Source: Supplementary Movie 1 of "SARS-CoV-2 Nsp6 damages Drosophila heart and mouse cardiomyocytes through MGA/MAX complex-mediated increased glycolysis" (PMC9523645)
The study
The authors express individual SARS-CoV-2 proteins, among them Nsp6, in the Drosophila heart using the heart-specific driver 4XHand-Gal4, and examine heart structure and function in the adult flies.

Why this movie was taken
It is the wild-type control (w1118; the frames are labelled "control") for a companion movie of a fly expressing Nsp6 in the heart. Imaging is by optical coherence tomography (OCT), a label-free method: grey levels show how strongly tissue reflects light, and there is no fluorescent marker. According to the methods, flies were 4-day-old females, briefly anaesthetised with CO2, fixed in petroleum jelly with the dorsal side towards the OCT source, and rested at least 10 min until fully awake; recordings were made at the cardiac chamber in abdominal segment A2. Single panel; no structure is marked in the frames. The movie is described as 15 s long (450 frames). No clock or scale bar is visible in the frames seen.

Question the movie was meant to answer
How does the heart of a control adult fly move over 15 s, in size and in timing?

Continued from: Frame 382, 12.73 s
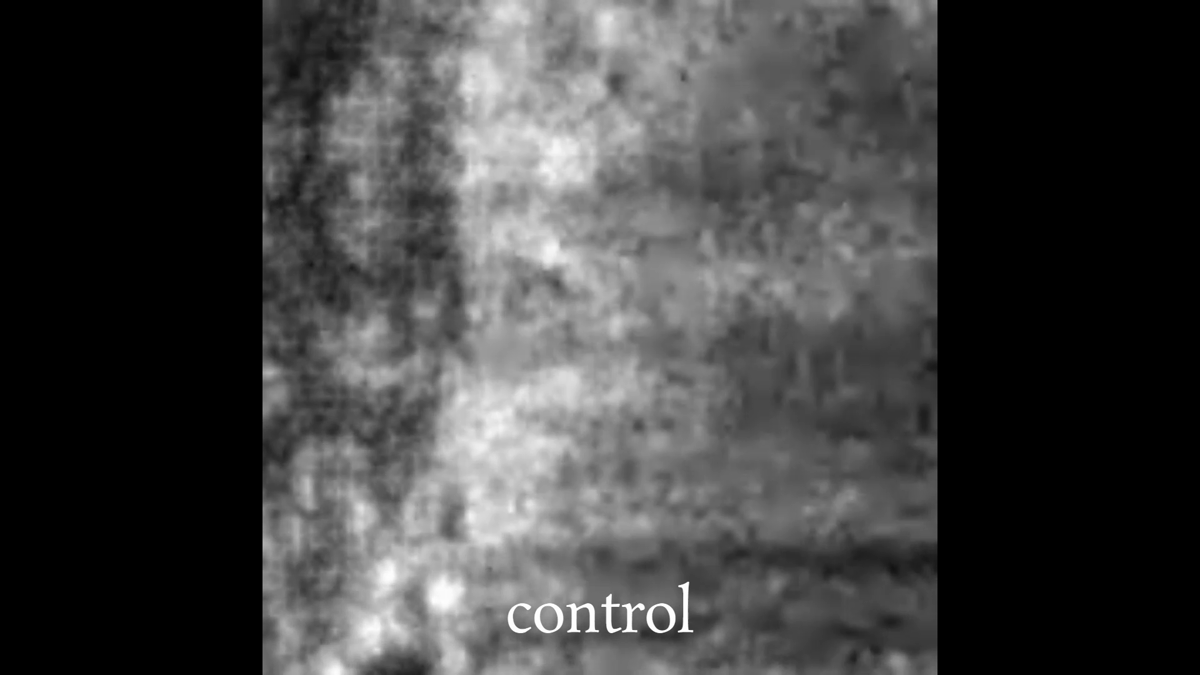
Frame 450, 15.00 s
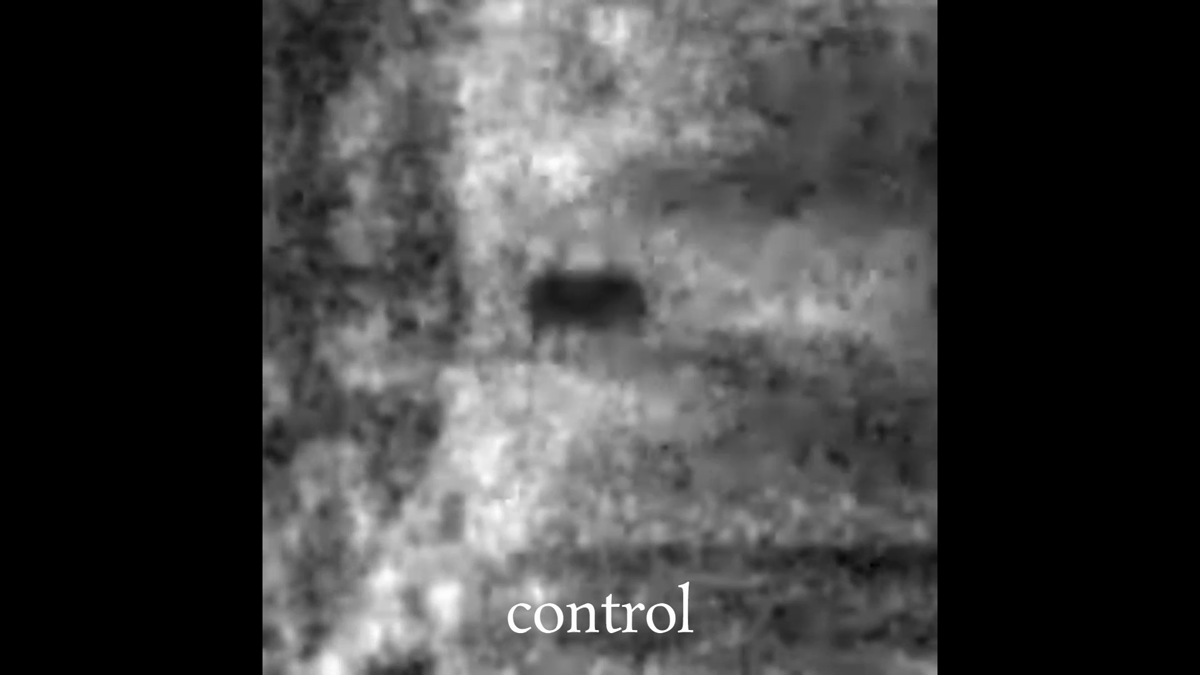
The heart has come back into view and is beating quickly again, so the missing lumen was temporary. A faint opening appears at 13.23 s, larger ones at 13.43 and 13.60 s, and a wide one at 13.87 s; five more peak by 14.87 s. The gaps between beats are uneven at first, up to 0.27 s, and settle to 0.17 to 0.20 s. In the last cycle the lumen is a faint trace at 14.77 s, widest at 14.87 s, a faint trace again by 14.97 s and reopening at 15.00 s, so the period is again 0.20 s, or 5 beats per second.

The neighbouring tissue returns toward its early pattern as the openings grow, which strengthens the view that abdominal movement took the chamber out of the section and then brought it back. A temporary contracted arrest remains possible.

Opening takes one to two frames and closing about three, as in the first beats, so contraction and relaxation have not clearly slowed. At its widest the chamber is nearly as broad as before but shorter in depth, without the arched indentation, probably because the tube is cut at a slightly different level or is less slack.

The control baseline is thus fast beats that nearly empty this section, interrupted by open rests, one slow spell and a stretch that cannot be scored.

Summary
The fly heart works as a muscular tube. Its cardiomyocytes contract together, nearly emptying the A2 chamber in this section, then relax so the wall recoils and hemolymph can refill it. Calcium release probably drives each squeeze and SERCA reuptake helps set how fast the wall relaxes [PMC9338278], though neither is seen.

For the first 4 s the chamber beats steadily, 5 times per second. From 4.2 s openings are about a third smaller at the same rate, and the chamber rests open at about 5.0–5.3 s. From 5.5 to 6.8 s five weak openings come about 0.30 s apart. Longer openings come at about 6.9–7.2 s and 8.65–9.05 s, with large, fast beats between. As the second closes, the neighbouring tissue slides sideways; one small opening follows at 9.42 s, and no clear lumen opens from about 9.5 to 13.2 s. Openings return over roughly half a second, and fast beating continues to 15 s.

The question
Partly answered. When in view, the control heart swings between a wide chamber and a thin slit (0.13, 2.67 s) or a faint trace. In the early beats the side-to-side width falls by roughly 70–75% and the lumen area to about a tenth. The period is 0.20 s, ranging from 0.17 to 0.23 s until 4 s; it lengthens to about 0.30 s in the weak spell and is near 0.20 s again at the end. This fits the 4 to 6 beats per second reported for normal flies by OCT [PMC6447591]. From about 9.5 to 13.2 s neither size nor rhythm can be scored. Sizes at 4.2–6.8 s and after 13.2 s are also less certain, because the surrounding tissue shows that the section differs. Without a scale bar, diameters stay relative. One fly cannot give the normal range.

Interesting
First, the chamber pauses open, not contracted, so the rests are probably delayed firing of relaxed muscle. Other work on intact flies also finds occasional pauses at end-diastolic diameter [PMC5362267], and longer diastole when a fly is threatened and starts to move [PMC13739268]. A nervous slowing or a reversal of beat direction could each explain the rests; both are guesses here. Imaging two segments together, with cardiac nerves intact or silenced, would test them.

Second, the lumen disappears as the neighbouring tissue moves by about a quarter of the chamber's open width, and it returns as that tissue recovers its early pattern. The awake fly's abdominal muscles have therefore probably carried the heart out of the section; a contracted arrest is less likely but possible. The earlier weak spell is harder to explain by movement alone, because its beats are slower as well as smaller. Volumetric OCT with tracking of the abdominal wall, or calcium imaging in cardiomyocytes, would separate these.

Third, tissue can indent the open chamber, and at 7.65 s the chamber rounds before collapsing. This may mean the relaxed wall is slack and early tension rounds it. I am moderately unsure, because the section may shift. High-speed imaging while altering hemolymph volume or alary-muscle tension could test this.

